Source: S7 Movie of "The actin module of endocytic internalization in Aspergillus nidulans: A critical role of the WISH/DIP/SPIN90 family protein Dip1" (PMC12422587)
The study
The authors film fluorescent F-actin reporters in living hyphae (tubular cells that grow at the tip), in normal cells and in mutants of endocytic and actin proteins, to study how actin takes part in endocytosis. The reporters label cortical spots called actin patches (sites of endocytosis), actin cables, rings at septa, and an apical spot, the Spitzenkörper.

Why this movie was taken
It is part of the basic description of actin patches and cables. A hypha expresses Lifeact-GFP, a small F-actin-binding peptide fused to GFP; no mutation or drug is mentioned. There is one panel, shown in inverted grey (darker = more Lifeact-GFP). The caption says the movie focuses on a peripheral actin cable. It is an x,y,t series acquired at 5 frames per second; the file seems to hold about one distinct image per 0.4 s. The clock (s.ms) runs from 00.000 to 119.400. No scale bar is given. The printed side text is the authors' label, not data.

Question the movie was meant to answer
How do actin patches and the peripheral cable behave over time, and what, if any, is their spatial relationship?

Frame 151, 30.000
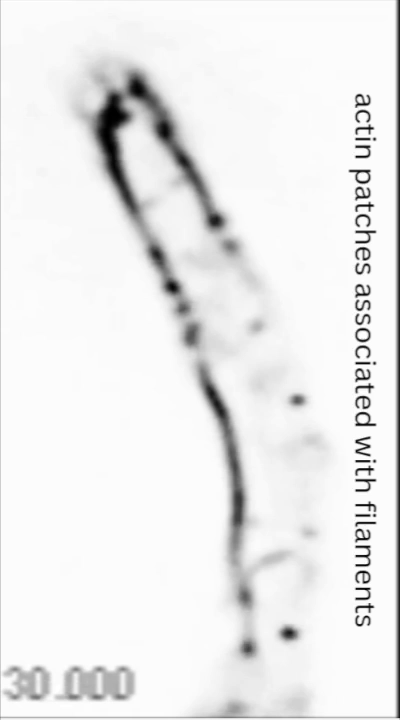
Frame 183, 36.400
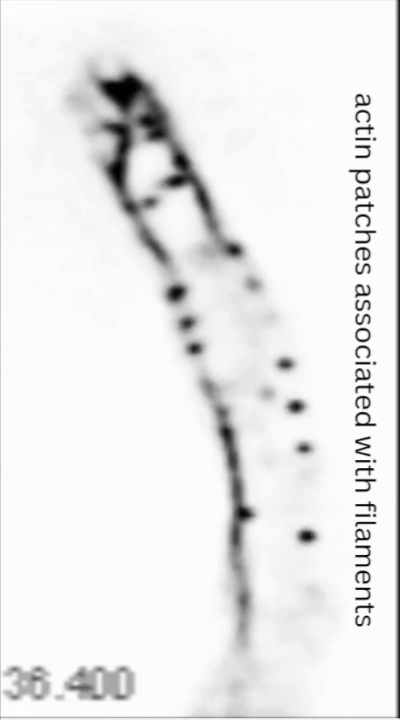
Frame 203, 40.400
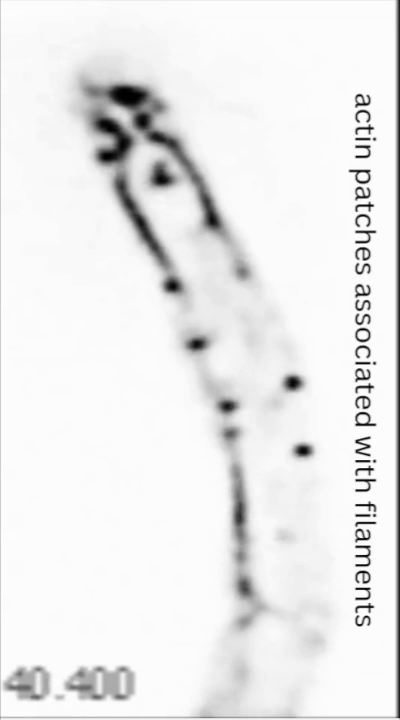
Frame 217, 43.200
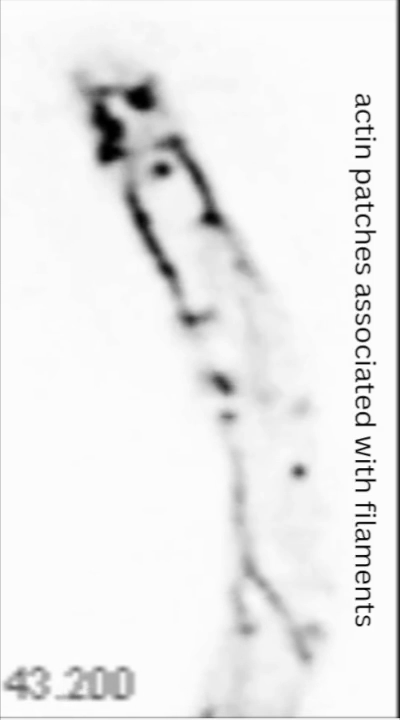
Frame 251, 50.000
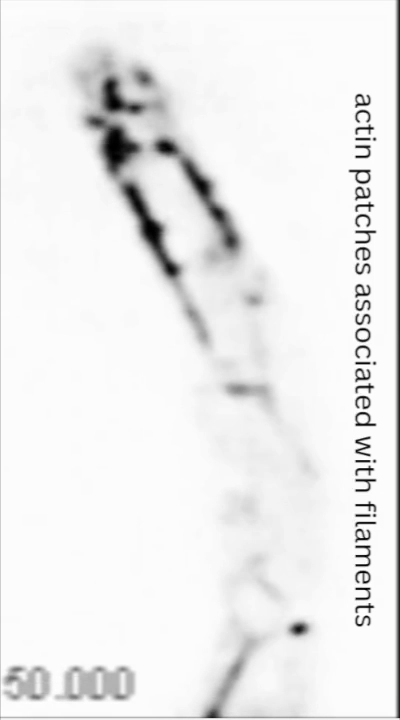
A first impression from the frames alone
F-actin bridges between the two cables repeatedly condense into stubs, spots or a free compact body. Seen: thin transverse filaments linking the cables become dense stubs (about 30-34 s), spots (66-68 s), a row of beads (75-78 s) and a bar that leaves the main cable and shortens to an oval (114-119 s). Two stubs rejoined into one bar at about 37 s, and a remnant then lay free in the cytoplasm for several seconds. Inference: contraction or compaction of a broken bundle can produce objects that look like endocytic patches. A crosslinker, myosin II or myosin V could do this, as could severing followed by annealing. Some Lifeact spots may therefore not be endocytic sites. The background lists patches, cables, rings and an apical spot, but no such intermediate.

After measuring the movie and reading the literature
Actin "bridges" are mostly pairs of actin patches
What looked like actin bridges breaking and shrinking into spots was, in all three episodes examined, a set of separate actin spots that met as a bar; they are probably ordinary endocytic patches, although no second marker tests this.

What cannot be tested comes first: this movie has one colour and one plane, so neither the identity of the spots nor any motor or crosslinker is tested.

Two bright cables flank a clear space in this hypha, and the first reader saw filaments cross it, break and condense. The bodies are there. In the three named episodes, however, separate spots came before a bar in 3 of 3, and a continuous bridge came first in 0 of 3.

In the first episode the space is empty until two faint spots arise, one beside each cable. The gap stays near background while they darken, and the signal between the cables rises about 11-fold in 7 s. That is new assembly in two places, the result the reader named as refuting. The left spot lasts about 13 s, close to the published 13.7 s, and moves inward late, as patches do in the authors' Fig 3 and S3 Fig. The stubs and the free body each have the signal of one patch.

In the second, separate spots touch as a bar and then separate again. In the third, two spots 48 px apart meet at a cable end; the bar they make detaches and shortens from 47 to 26 px. This shortening is confirmed. It comes with a 42% loss of signal, so pure compaction is not favoured, though shortening with disassembly is possible.

Across this hypha, 32 of 35 tracks caught starting faint gained new signal, and none conserved it. Against me, over all 84 tracks only 53 did so clearly and 20 showed no gain; some begin already bright or are badly linked, but compaction is not excluded for them.

In other movies, one ArpC1-GFP bar brightens and is replaced by compact spots, and one Lifeact doublet in S8 ends as one spot. Elongated spots also occur in the formin mutant whose caption says cables are absent. ArpC1 and F-actin rise and fall together in the authors' five two-colour patches (Fig 10F). These show that a patch marker can have such shapes, not that these S7 bodies contain it.

The paper reports patches along cables, using stills of this movie in Fig 4C, and growing and shrinking filaments between neighbouring patches. I found no account of patches meeting as a bar. Fusion of two patches remains possible, but the joined body in the first episode has less signal than the two spots together. The wider claim, that Lifeact spots may often not be endocytic, is not supported by this movie; a two-colour, volumetric movie would test it.

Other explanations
1. Compaction of pre-existing transverse bundles by a motor or crosslinker (the reader's reading), about 0.08. For: C shortens at constant width; A ends rounded; 12 of 84 tracks conserve strip signal. Against: bridge first in 0 of 3; A rises 11-fold, C loses 42%, B reopens. Motor or crosslinker: untested.
2. Fusion of two patches or coated vesicles, about 0.3 as a sub-case of the best explanation (A, C). For: inward convergence; left loss with right gain in A. Against: the A body holds 27.0k, below the 45k sum of both spots, so one may have vanished. Single plane.
3. Projection of spots at different depths, about 0.3 as a contributor. For: B separates again. Against: smooth convergence in A and C. Untested without z.
4. Shrinkage of a filament linking patches, as the authors suggest for S8, about 0.1 as main cause. For: threads. Against: threads are much fainter than the spots.
5. Compression, duplicated frame or clipping, under 0.03.

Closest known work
Nearest: PMC12422587 (source, opened): same patches, static-motile-inward life, filaments linking neighbouring patches. Left as new: only the description that spots meet as a transverse bar, and in C that the bar leaves a cable and shortens; mechanism unknown.
PMC4860496 (passages opened): A. nidulans Lifeact shows cables and patches, with cables in a slow mesh, a warning that the probe can slow actin; nothing on bars in passages read.
PMC4775215 (passages opened): in yeast pan1-18TA, endocytic vesicles and endosomes interact before fusion on actin cables, and actin clumps form; a mutant, with other markers.
PMC7707826 (opened by keyword): no relevant passage found.
PMC3365027 and PMC7098657 (abstracts only): collar patches with fimbrin and Arp2/3; fimbrin-organised actin in hyphal tips.

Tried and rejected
Search for a faint bridge before A: gap 16-27 grey, no continuous line; gain-4 view useless on inverted grey. Automated patch lifetimes: median 7.4 s (n=141), well below the published 13.7 s, because tracks fragment, with some implausibly long links; not used. The same tracker supplies checks, so those populations include cable-associated and mis-linked spots. The strip test over all 84 tracks was weaker (53 of 84) than over the faint starters (32 of 35); both are given. S8 kymograph could not tell fusion from loss of one spot. Fixed-box sum for C includes cable and clipped pixels; it too falls (158k to 97k, frames 579-597), and the segmented object was preferred. S29 frames come in identical pairs and are too sparse. Searches for patch merging or seeding found no matching report.

